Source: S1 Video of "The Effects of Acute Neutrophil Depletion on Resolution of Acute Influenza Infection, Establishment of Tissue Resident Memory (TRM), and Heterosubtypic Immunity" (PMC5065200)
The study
The authors deplete neutrophils from mice with an anti-Ly6G antibody around the time of influenza infection and compare CD8+ T cell responses with those of control mice. Part of the work is intravital multiphoton imaging of the trachea in anaesthetised, ventilated mice.

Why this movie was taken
It is the control-mouse movie, day 9 after infection, to be compared with a neutrophil-depleted mouse. GFP-expressing OT-1 CD8+ T cells (green), whose receptor recognises the ovalbumin peptide SIINFEKL, were transferred into a C57BL/6 mouse, which was then infected with HK-X31 influenza virus carrying that peptide. Only the transferred T cells are shown; neutrophils, virus and tracheal tissue are not marked. Single panel, 25x objective, 256 pixel resolution, displayed in extended focus (depth merged into one view) with a grid. The printed clock runs from 0 to about 40 min. Scale bar 100 µm. The colour bar at lower right is labelled Time.

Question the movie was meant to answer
What do the virus-specific CD8+ T cells look like in the trachea at this stage, and how, if at all, do they move?

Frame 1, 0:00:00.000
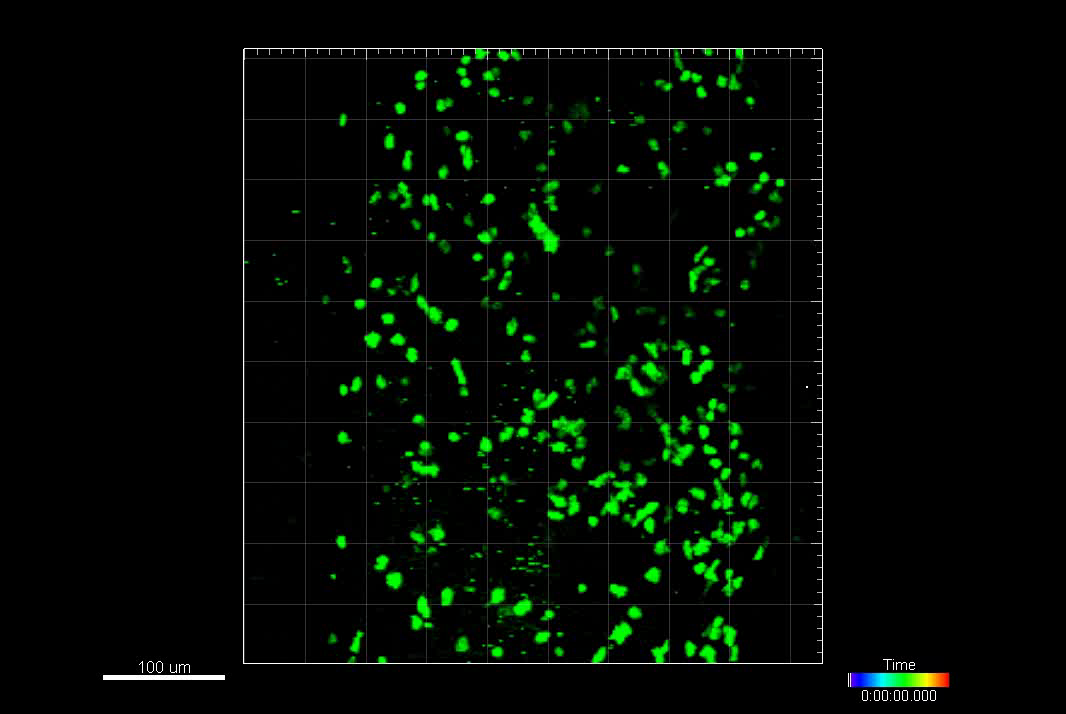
The system is the influenza-infected tracheal wall late in the effector phase, now populated by virus-specific CD8+ T cells. Earlier work shows that such cells are primed by dendritic cells in draining lymph nodes, multiply, leave the blood at the inflamed airway and crawl through the mucosa, killing cells that display viral peptide. Here the OT-1 receptor recognises SIINFEKL carried by the virus. By day 9 infectious virus is usually low or nearly cleared, and some effectors can begin to become resident memory cells. Neutrophils have been reported to leave CXCL12 trails that guide CD8+ T cells in influenza-infected trachea, so this neutrophil-replete mouse sets the baseline for motility.

Recruitment has already succeeded: probably a couple of hundred GFP+ OT-1 cells occupy the field, unevenly, with denser groups toward the lower right. Many bodies are roughly 10 µm across and compact, while others are elongated or irregular, as expected of polarised, crawling T cells, though one frame cannot show movement. Merged depth means that apparent clusters need not be cells in contact. Short dashes along the scan direction may be cells passing quickly, perhaps in blood or airway fluid, or tissue motion; I would not count them as crawling cells.

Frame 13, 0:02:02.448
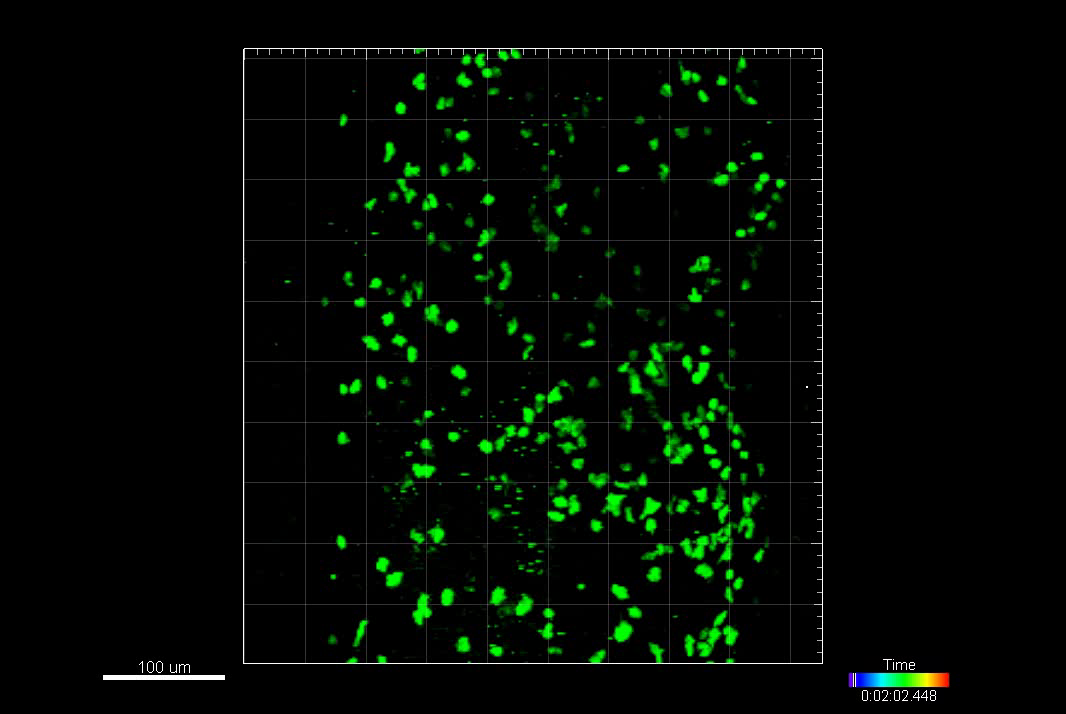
The OT-1 cells are mostly probing in place, with a minority moving: over two minutes many stay within a body length of where they began, while neighbours change shape. Because stationary cells keep their positions across the field, tissue drift cannot explain these local changes. Left of centre, a rod-like T cell over 20 µm long shortens into a compact body, which fits actomyosin drawing in the trailing part of a crawling cell, or a pause on contact; the target, if any, is unmarked. Just above it, what looked like one long cell is really a pair: the slender member pulls about 10 µm away from its rounder neighbour. In the dense group, a faint strand stretches between two clusters, probably a deforming or migrating cell.

The large bright body near the upper centre, about 45 µm long and so probably several cells, dims abruptly after the first minute, leaving two faint profiles in its place. It may have left the imaged depth, detached or lysed; these frames cannot decide. The short dashes recur in the same zone, consistent with a persistent flow path, though none can be tracked.

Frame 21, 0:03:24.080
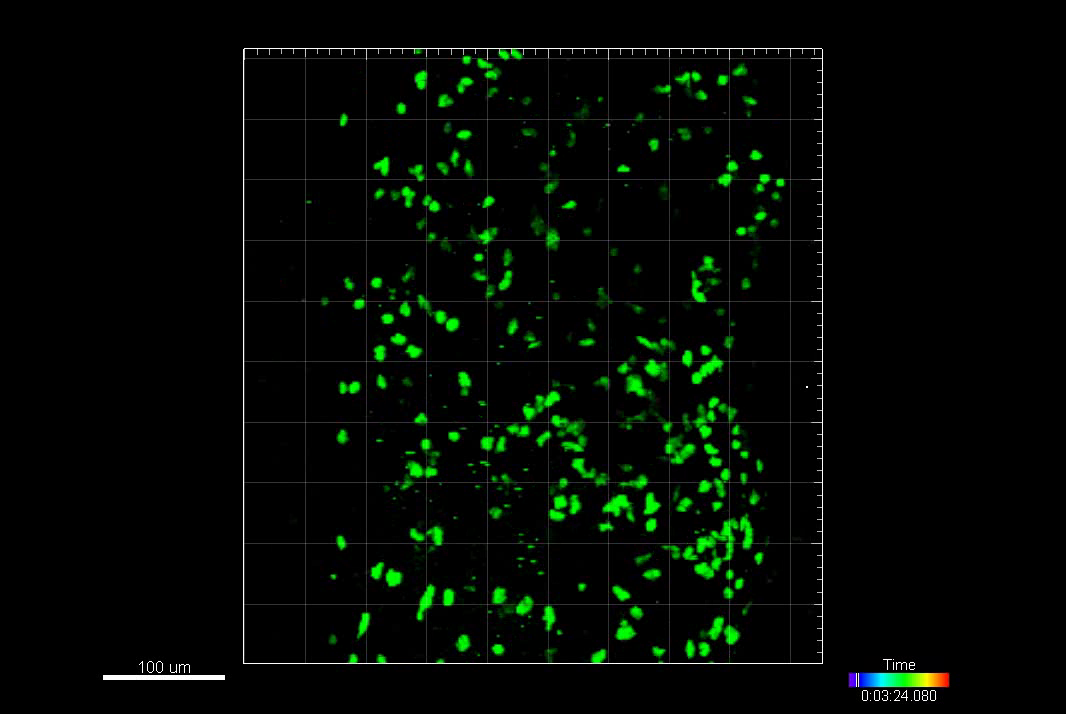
The OT-1 cells keep crawling locally, mostly by changing shape rather than by travelling. In this interval of about 80 seconds, most movers advance a body length or less, while many neighbours hold position. One cell in the upper left shifts about 13 µm and goes from elongated to roughly triangular, as if its single leading edge had given way to competing protrusions. Low in the field, two bright cells in contact line up into one slanted profile nearly 30 µm long, so that length belongs to a pair rather than to one stretched T cell.

In the dense group, a compact cell stays put for most of the interval, then seems to stretch toward a neighbouring cluster by the end. That suggests stop-and-go movement, perhaps pauses to test surfaces for SIINFEKL, but no target is marked.

The faint strand barely shifts for over a minute, then dims and breaks up. This weakens the idea of a migrating cell and favours a retracting thin process or a cell lying at the edge of the imaged depth.

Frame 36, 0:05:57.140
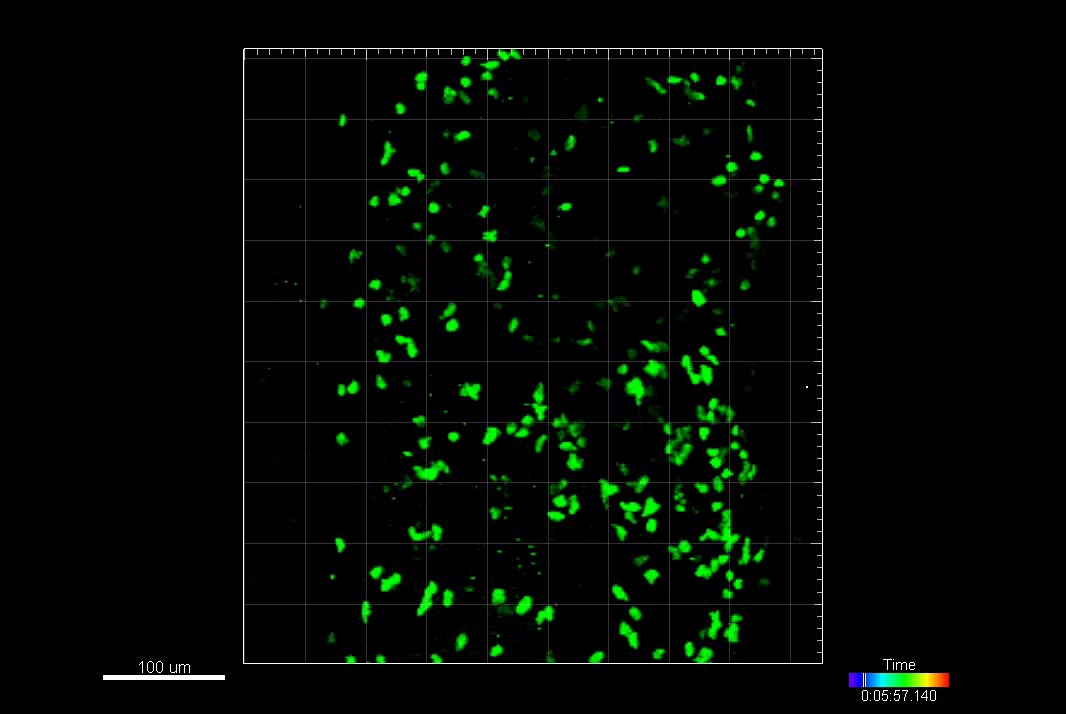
The OT-1 cells remain in a probing mode: they extend and withdraw parts of themselves repeatedly but cover little ground. A curved T cell profile right of centre, about 30 µm long, shortens within the first minute toward its lower end and then stays compact there, consistent with a trailing part being pulled in, though overlapping cells could contribute. In the dense group, a bright cell or cluster pushes out a process of roughly 15 µm, then largely withdraws it within a minute. Left of the centre, an elongated cell becomes lobed, as if protruding in several directions, although a fainter neighbour overlaps it; actin probably drives both changes, but any peptide-bearing target is unmarked.

Some cells do travel, and they can turn back: the upper-left cell pauses, then lengthens and retraces about 11 µm of the path it has just taken, nearly all of it in the last 50 seconds. The slanted pair low in the field hardly moves.

Several dim cells at upper centre fade together, which favours a small depth shift over individual deaths. A trace of the faint strand persists, weakening my earlier suggestion of retraction.

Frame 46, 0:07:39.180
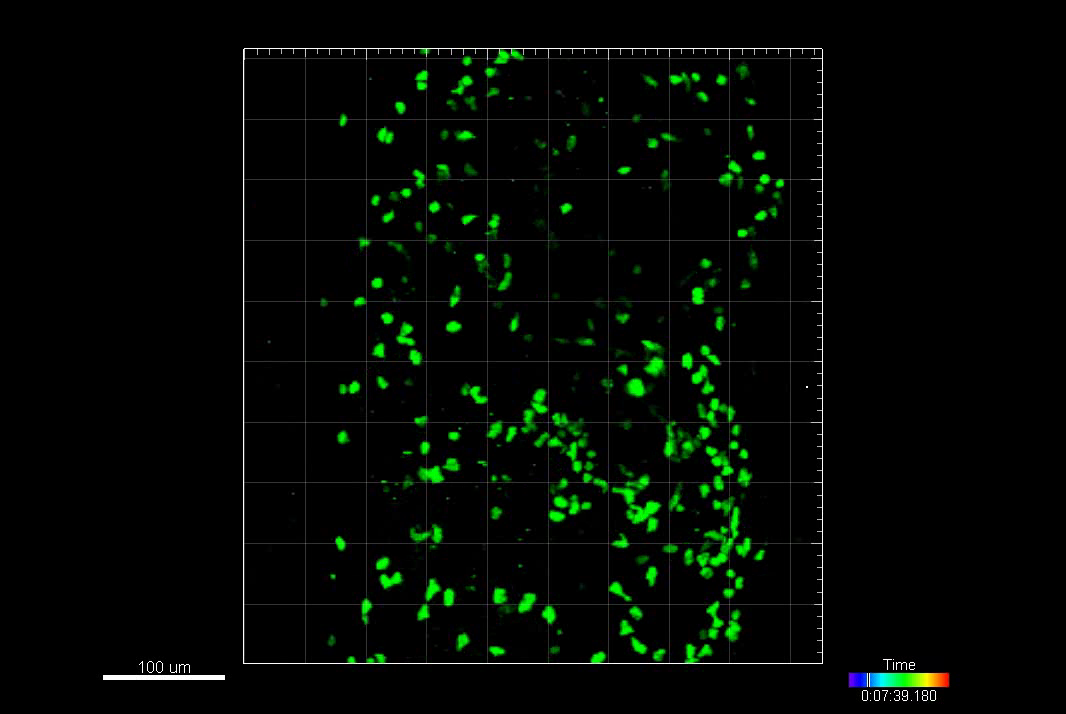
The OT-1 cells mostly continue their local search, but some in the dense group now separate or spread. The slanted pair low in the field narrows at its contact, then parts into two bodies about 20 µm apart; because two bodies were distinct there from the start, this is parting of neighbours, not division. Further up, compact profiles rearrange into a loose chain toward the neighbouring cluster, probably through short crawling movements along or across one another.

The upper-left traveller continues back along its path for about 15 µm, near 9 µm/min, so it is faster than before while nearby cells hold position.

Two elongated profiles appear near the centre and vanish by the end. Because nearby dim cells brighten with them, a depth shift is likelier than crawling, though passage in a vessel remains possible. New positions appear only about every 50 seconds, so abrupt changes need not mean fast ones.

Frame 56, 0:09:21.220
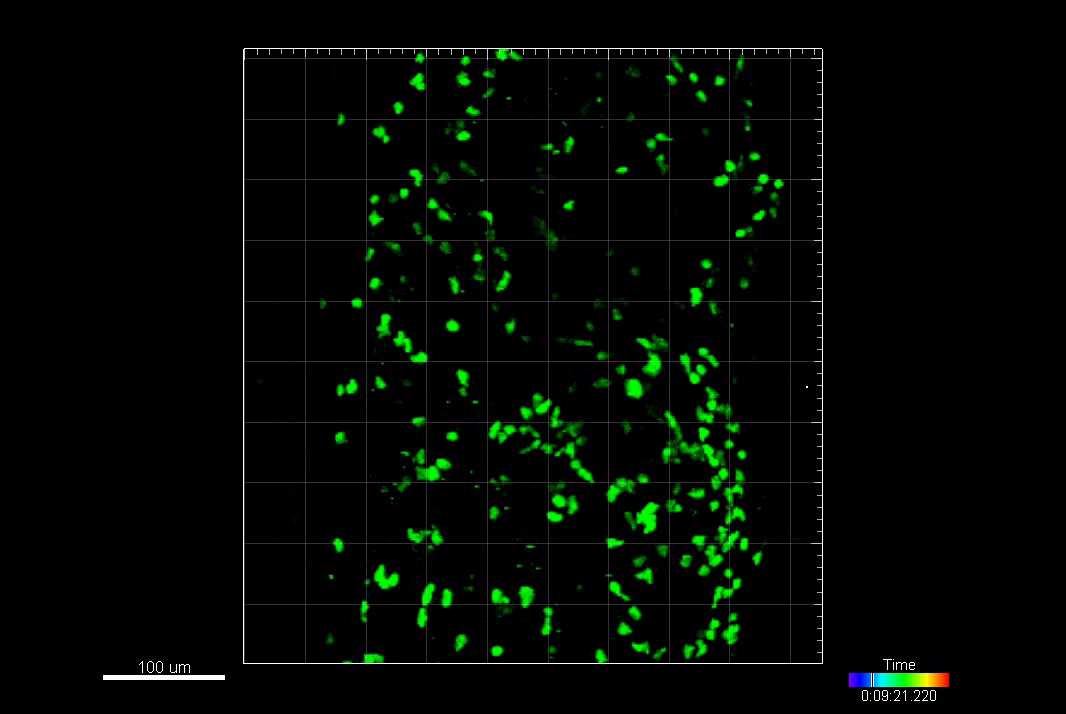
The OT-1 cells in the dense group keep exchanging neighbours. The loose chain I described has now opened into smaller sets as the bright bridge toward the next cluster rounds up, so those contacts were brief, or only overlaps in depth. Short-lived contacts suit T cells sampling surfaces without being held by antigen for long, but with peptide unmarked that is a guess.

Left of the group, an elongated cell advances about 16 µm, mostly late in the interval (roughly 10 µm/min on average), while compact cells nearby barely move. Low in the field, a compact profile draws out to about 27 µm and narrows at its middle with little net travel; two bodies lay here at the start, so these are probably overlapping cells sliding apart. Two cells further left close their gap until their profiles touch, probably by crawling or spreading.

Near the dense right margin, a profile about 40 µm long has become compact bodies by the next image, about 50 seconds later, so it was probably several aligned cells. Beside it, a hazy cluster spreads sideways and a slender profile sharpens; cell extension or a depth shift could explain that.

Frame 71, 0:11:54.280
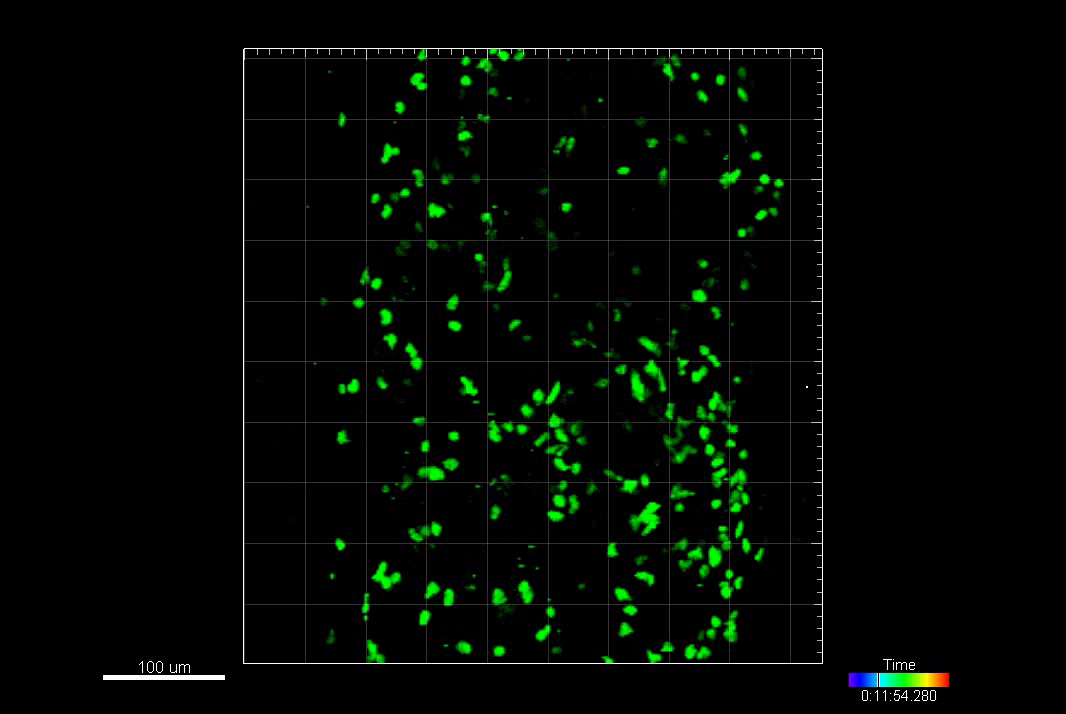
The OT-1 cells alternate between compact and stretched shapes, and only some turn this into travel. Above the dense right-hand group, a round T cell about 16 µm wide elongates to roughly 25 µm while barely shifting its centre, and its neighbour then stretches almost parallel to it. Shared alignment might mean they are following the same matrix fibre or tissue gap, but the tracheal tissue is unmarked.

In the central group, a cell pulls away from its companion as a rod, advancing about 15 µm (near 6 µm/min). Below it, the slanted tail of the group draws in toward the cluster and becomes two compact bodies, as retracting or crawling cells would. The upper-left traveller, which had rested at the far end of its path, turns round and covers about 17 µm back the way it came (near 7 µm/min). It is therefore patrolling a short stretch of tissue, not migrating across the field, as a T cell re-testing the same surfaces or confined by tissue structure would.

The slender profile I noted shortens to a compact body, favouring a cell changing shape. Three clustered cells nearby stay put, perhaps held by antigen or adhesion.

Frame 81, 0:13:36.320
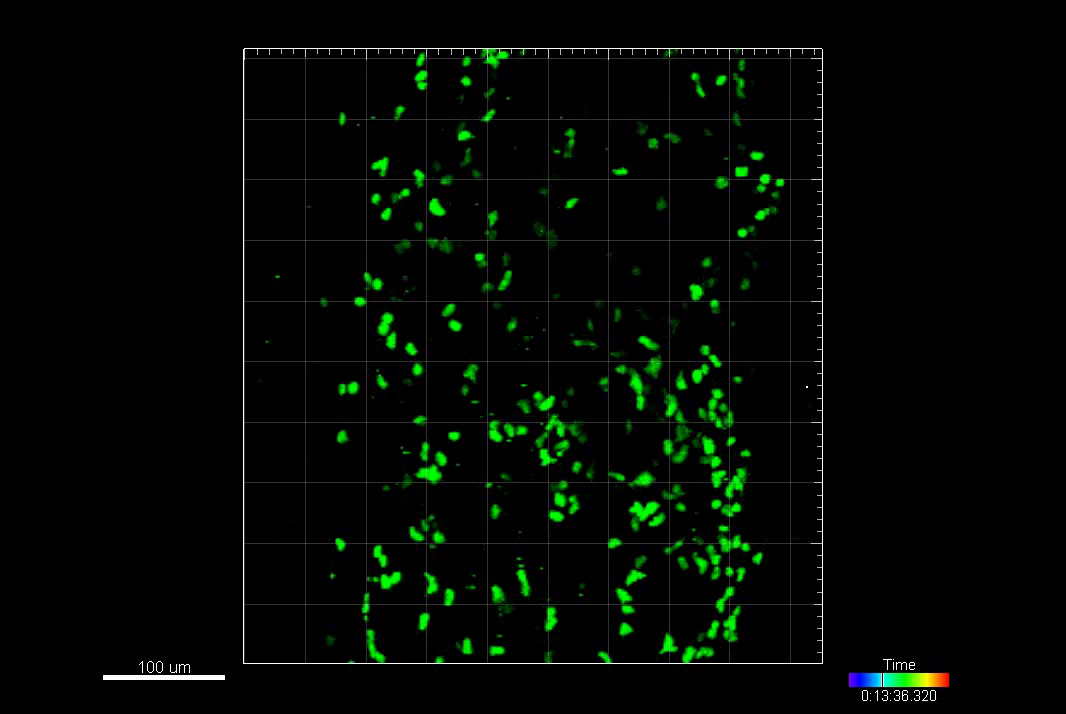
The OT-1 cells continue to turn shape change into short, reversible moves. The rod that had pulled away from its companion in the central group shortens and draws back until their profiles touch, so that separation was an excursion rather than departure. Reversal suits a T cell shifting actin growth from one end to another while searching locally.

Above the dense right-hand group, the first stretched cell stays elongated, but its parallel neighbour gives way to a hazy, broader profile. This brief alignment weakens my suggestion of a shared fibre. Within the dense group, the bright cluster opens into several lobes with one body partly apart, as probing or separating cells would.

The upper-left traveller completes its return, covering another 12 µm (near 7 µm/min) to the place it occupied about eight minutes earlier. A cell also leaves a cluster at lower left, by about 10 µm. Low in the field, one cell narrows to nearly 25 µm long with little net travel, again showing that elongation alone does not mean migration.

Since the start, the visible GFP+ area has fallen by about 30%, while cells that never move have dimmed less than that, so some cells have probably slipped out of the imaged depth as well as faded.

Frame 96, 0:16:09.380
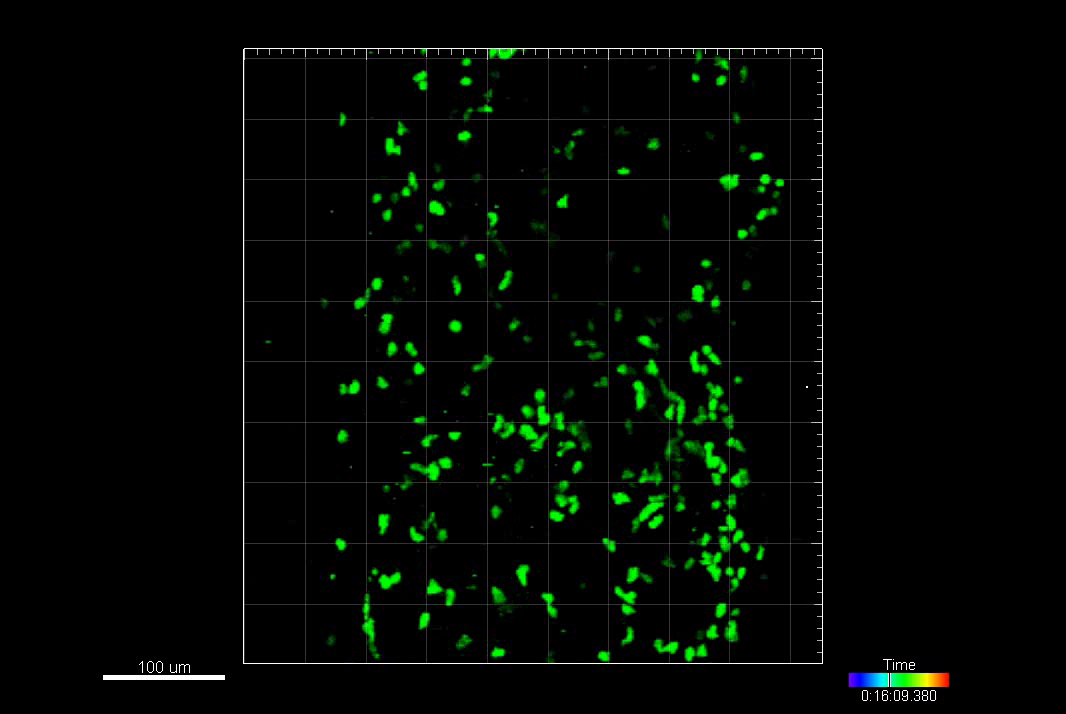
The OT-1 cells are still meeting and parting locally, while a few make faster, intermittent advances. In the upper left, the traveller waits for about 50 seconds, then reverses again and retraces about 20 µm in two steps (near 12 µm/min) as a second cell approaches it. Another cell leaves a neighbouring pair by roughly 20 µm (near 8 µm/min), while its partner stays put. The cell that left its cluster at lower left travels on by about 27 µm (near 11 µm/min).

In the central group, cells briefly link into a branching bridge, then resolve into compact bodies. In the lobed cluster to its right, one cell parts by about 15 to 20 µm, while another lengthens to roughly 30 µm beside a compact companion. This suits T cells crawling along one another without lasting adhesion, although overlap in depth could mimic contact.

Along the lower left edge, slender profiles extend up from the field margin and join others into a file about 50 µm long, as cells following an unmarked tissue line might. A strand about 35 µm long in the dense right-hand group could be one stretched cell or several aligned ones. The narrow cell low in the field shortens almost in place, as contractile actomyosin would allow.

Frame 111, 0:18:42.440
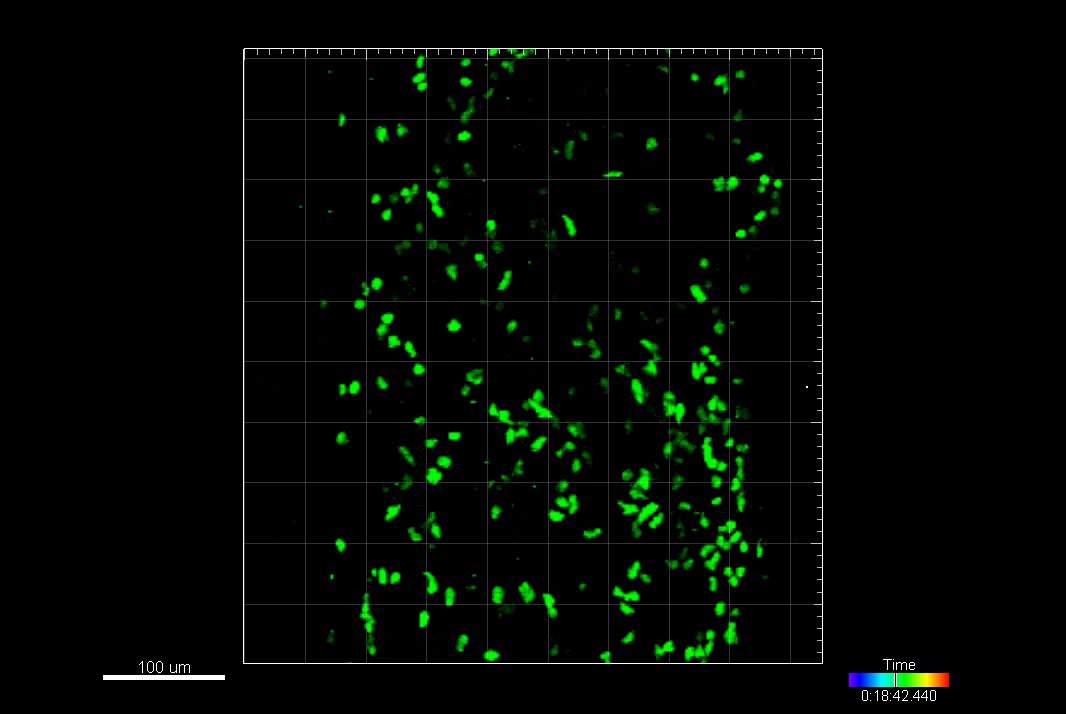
The OT-1 cells now scatter locally more than they gather. In the central group, the tight knot loosens as several cells spread into smaller sets with gaps between them, so those contacts again did not hold. The strand in the dense right-hand group has given way to compact bodies; that favours aligned cells, though a stretched cell pulling in its rear could contribute.

Some cells take short, directed steps. Between the central and lower-right groups, an isolated cell travels about 16 µm (near 6 µm/min) with no labelled partner beside it, so T cell contact is not needed for movement. Low in the field, another advances a similar distance toward a cell that stays put. The upper-left traveller moves about 14 µm in nearly even steps (near 5 µm/min), reaching the far end of its path for the second time; it is shuttling over a stretch of about 27 µm, with one round trip taking roughly ten minutes.

To the right, the paired rods hardly move while a neighbour closes in. Antigen or adhesion might hold them, but neither is marked.

